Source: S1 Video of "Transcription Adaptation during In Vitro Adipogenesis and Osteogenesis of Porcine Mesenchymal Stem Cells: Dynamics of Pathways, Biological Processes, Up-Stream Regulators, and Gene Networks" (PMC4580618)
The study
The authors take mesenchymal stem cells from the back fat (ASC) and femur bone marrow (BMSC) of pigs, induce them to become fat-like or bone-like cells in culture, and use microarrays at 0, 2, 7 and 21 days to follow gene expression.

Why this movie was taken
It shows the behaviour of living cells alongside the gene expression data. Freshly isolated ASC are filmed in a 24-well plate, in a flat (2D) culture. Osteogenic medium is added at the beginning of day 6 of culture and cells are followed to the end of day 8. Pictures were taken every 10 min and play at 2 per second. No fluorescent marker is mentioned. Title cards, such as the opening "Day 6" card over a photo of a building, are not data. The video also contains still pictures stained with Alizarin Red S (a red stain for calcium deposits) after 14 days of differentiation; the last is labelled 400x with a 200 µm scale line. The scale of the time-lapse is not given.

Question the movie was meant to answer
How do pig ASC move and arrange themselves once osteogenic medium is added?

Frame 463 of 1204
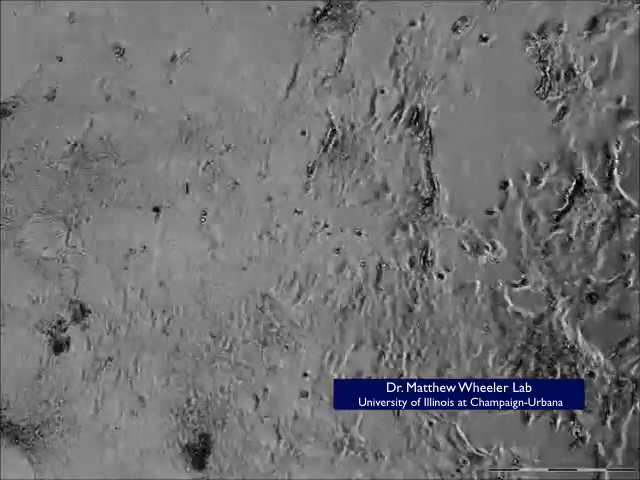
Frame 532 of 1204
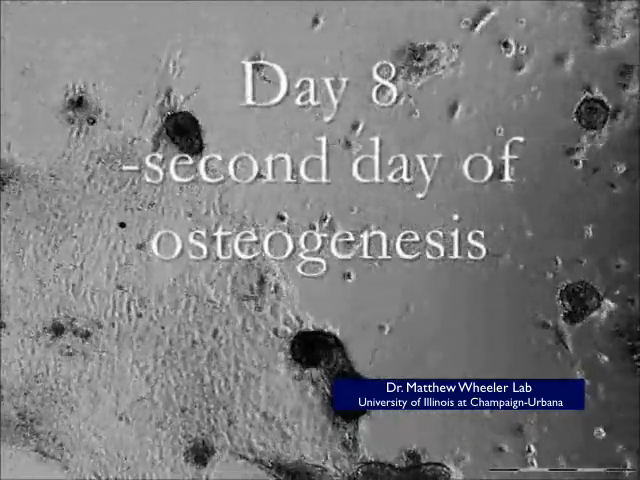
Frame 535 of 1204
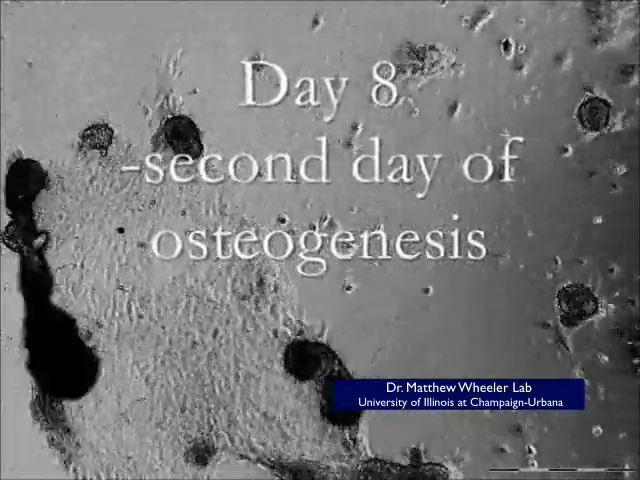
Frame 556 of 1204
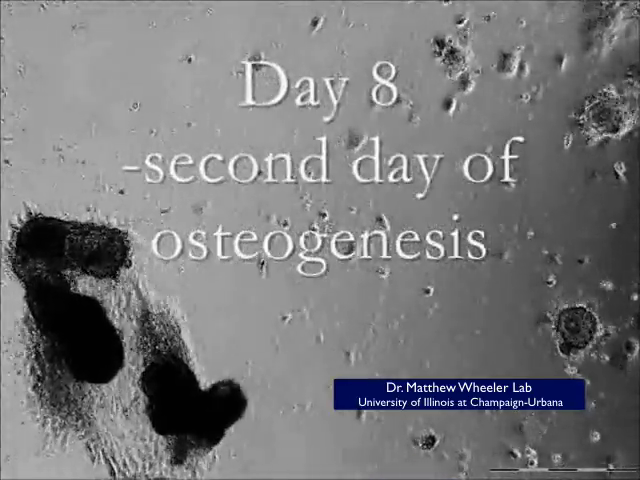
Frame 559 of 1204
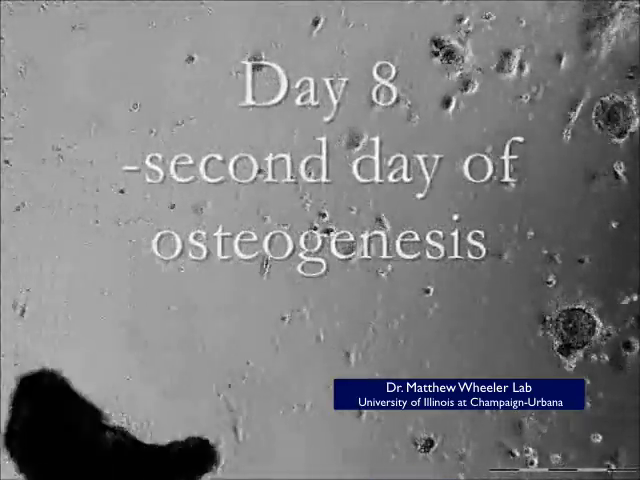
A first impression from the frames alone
The cell sheet fails in discrete jumps separated by quiet periods. Seen: the sheet clears between 516 and 532, gains a thick cord on its opposite margin by 535, is reduced to a narrow strip between masses by 550, and has gone into one body by 559. Notes 7 to 10 place several of these changes within three frames. Between jumps, cells at remaining edges look anchored and even respread (550 to 556), while cells on the darker side keep their places. Inference: this resembles fracture or stick-slip failure, where each lost anchor loads the next, rather than smooth contraction. Sheet peeling in dense mesenchymal cultures is known; the stepwise timing and the brief respreading before final failure are the less expected parts. The exact correspondence between video frames and 10-minute pictures is uncertain, so speeds are not measurable.

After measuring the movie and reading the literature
Cell layer peels off in sudden steps
In one filmed well, a flat layer of pig fat stem cells in bone-forming medium came off the dish in four large sudden losses, with little movement seen in the doomed patches just beforehand, although smaller changes continued between the losses.

The cause of this sheet collapse cannot be tested here: one well, no control, no force or inhibitor, and unknown time per frame. What can be tested is whether the sheet goes in jumps, whether it moves first, and whether time is missing.

Jumps are real. At frames 520, 535, 544 and 559, 18-22 of 78 image blocks change strongly, and these four lead at three thresholds. Days 6 and 7 and early day 8 never exceed 6.4% of blocks; the losses reach 23-28%. The upper-right sheet goes first, then a roll enters from the left margin, then the centre clears, then the rest gathers into one body.

Quiet periods are only partly real. Four of 14 steps in the window return to the earlier range. Change after 535 declines gradually, and 547 is raised. Respreading occurs in one of three intervals: between 544 and 556 dark area falls 6.6% and the grey fringe grows 28%. In the other two the dark area grows.

Patches about to be lost scarcely move. In 89 of 96 matches before the four losses, displacement is 0-1 pixel per step; at the loss none of 18 points can be matched. Injected shifts are recovered at 5 of 5 points. But matching across the whole interval works at only 3 of 18 points, so slow creep is not excluded, and the right edge crept before the first loss.

Bystander cells serve as a clock. Across three losses their change fits one ordinary step, and none of 13 two-step intervals looks as similar. At 520 the test is ambiguous, so some time may be missing there. Brightness and position are steady at all four, though a knock between pictures remains possible.

I favour episodic peeling of an attached sheet followed by recoil. Tension and adhesion failure are inferences. That each lost anchor loads the next is not shown: losses alternate between margins and surviving patches mostly stay put. Four events cannot establish stick-slip, and each may be a smooth peel too quick for the sampling.

The source paper already mentions rolling of the single layer and cites this video; the figures I viewed do not show the sheet. Smooth muscle sheets tear and cluster in a process modelled as brittle fracture, and stretched epithelia crack in bursts and pauses. What is new is a description of four patchwise losses in one stem-cell well. Filming each minute, with and without induction and myosin inhibition, would test it.

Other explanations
1. Missing pictures: for, real cuts at the day changes 262 and 463, and 520 is ambiguous; against, 535, 544 and 559 match one-step ageing of bystanders in both regions, 0 of 13 two-step intervals as high. 5% for the whole pattern, 15-20% for some missing time at 520.
2. Medium change, knock or flow as trigger: for, a knock between pictures leaves no record and a loose sheet is easily moved; against, no brightness or position step at 4 of 4 losses, loose cells and nodules in the right field largely keep their places. 10-15%.
3. Fast but smooth peel, under-sampled: for, no loss is seen in progress, and change at 538-547 tails off gradually; against, low steps at 550-556 separate the last two losses. 40% for how each single loss proceeds; compatible with the best explanation.
4. Slow strain of the whole sheet, hidden by the matching: for, long-interval matching fails at 15 of 18 points and the edge creeps; against, 89 of 96 single steps at 0-1 px and injected shifts recovered. 15%.
5. Cell death or toxic loss of adhesion: for, debris remains; against, a recoiled flap respreads in one interval and remaining cells persist to 754. Under 10%.

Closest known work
Nearest: PMC10008632 (opened). Smooth muscle cell sheets tear, detach and round into clusters; hole opening modelled as brittle viscoelastic fracture in phases of 5-10 min; blebbistatin slows detachment. Same: sheet tearing, recoil, rounding, stepwise opening. Differs: muscle cells, interior holes, phases about one cell length.
PMC11525174 (opened at passages): stretched suspended epithelial monolayers; cracks mostly begin at free edges and alternate rapid advance with pauses. Differs: imposed stretch, no substrate.
PMC3296722 (opened at passages): same group; ASC in osteogenic medium move to form large clusters and columnar nodules. No stepwise sheet loss in passages read; its videos were not available.
Left as new: only the description of four patchwise losses, with little earlier motion, in one osteogenic pig ASC well. Other search hits were read as openings only.

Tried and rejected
Even/odd test for pictures per file frame: no clear pattern, time base unsettled. Burnt-in scale bar: illegible, so no micrometre speeds. Sheet-area mask: misses pale sheet, shows only 5,269 px change at 535, less than 8,388 at 481 during the title fade, so it does not single out that loss. Whole-frame correlation: mixed with title fades and day cuts. Two tracking points beside the title, still matched at 520: dropped, and their 4 contrary shifts reported. Points on recoiled masses after 544: not used as sheet drift. Direct long-interval tracking: usable at 3 of 18 points only. Periodic timing (15, 9, 15 frames): too few.

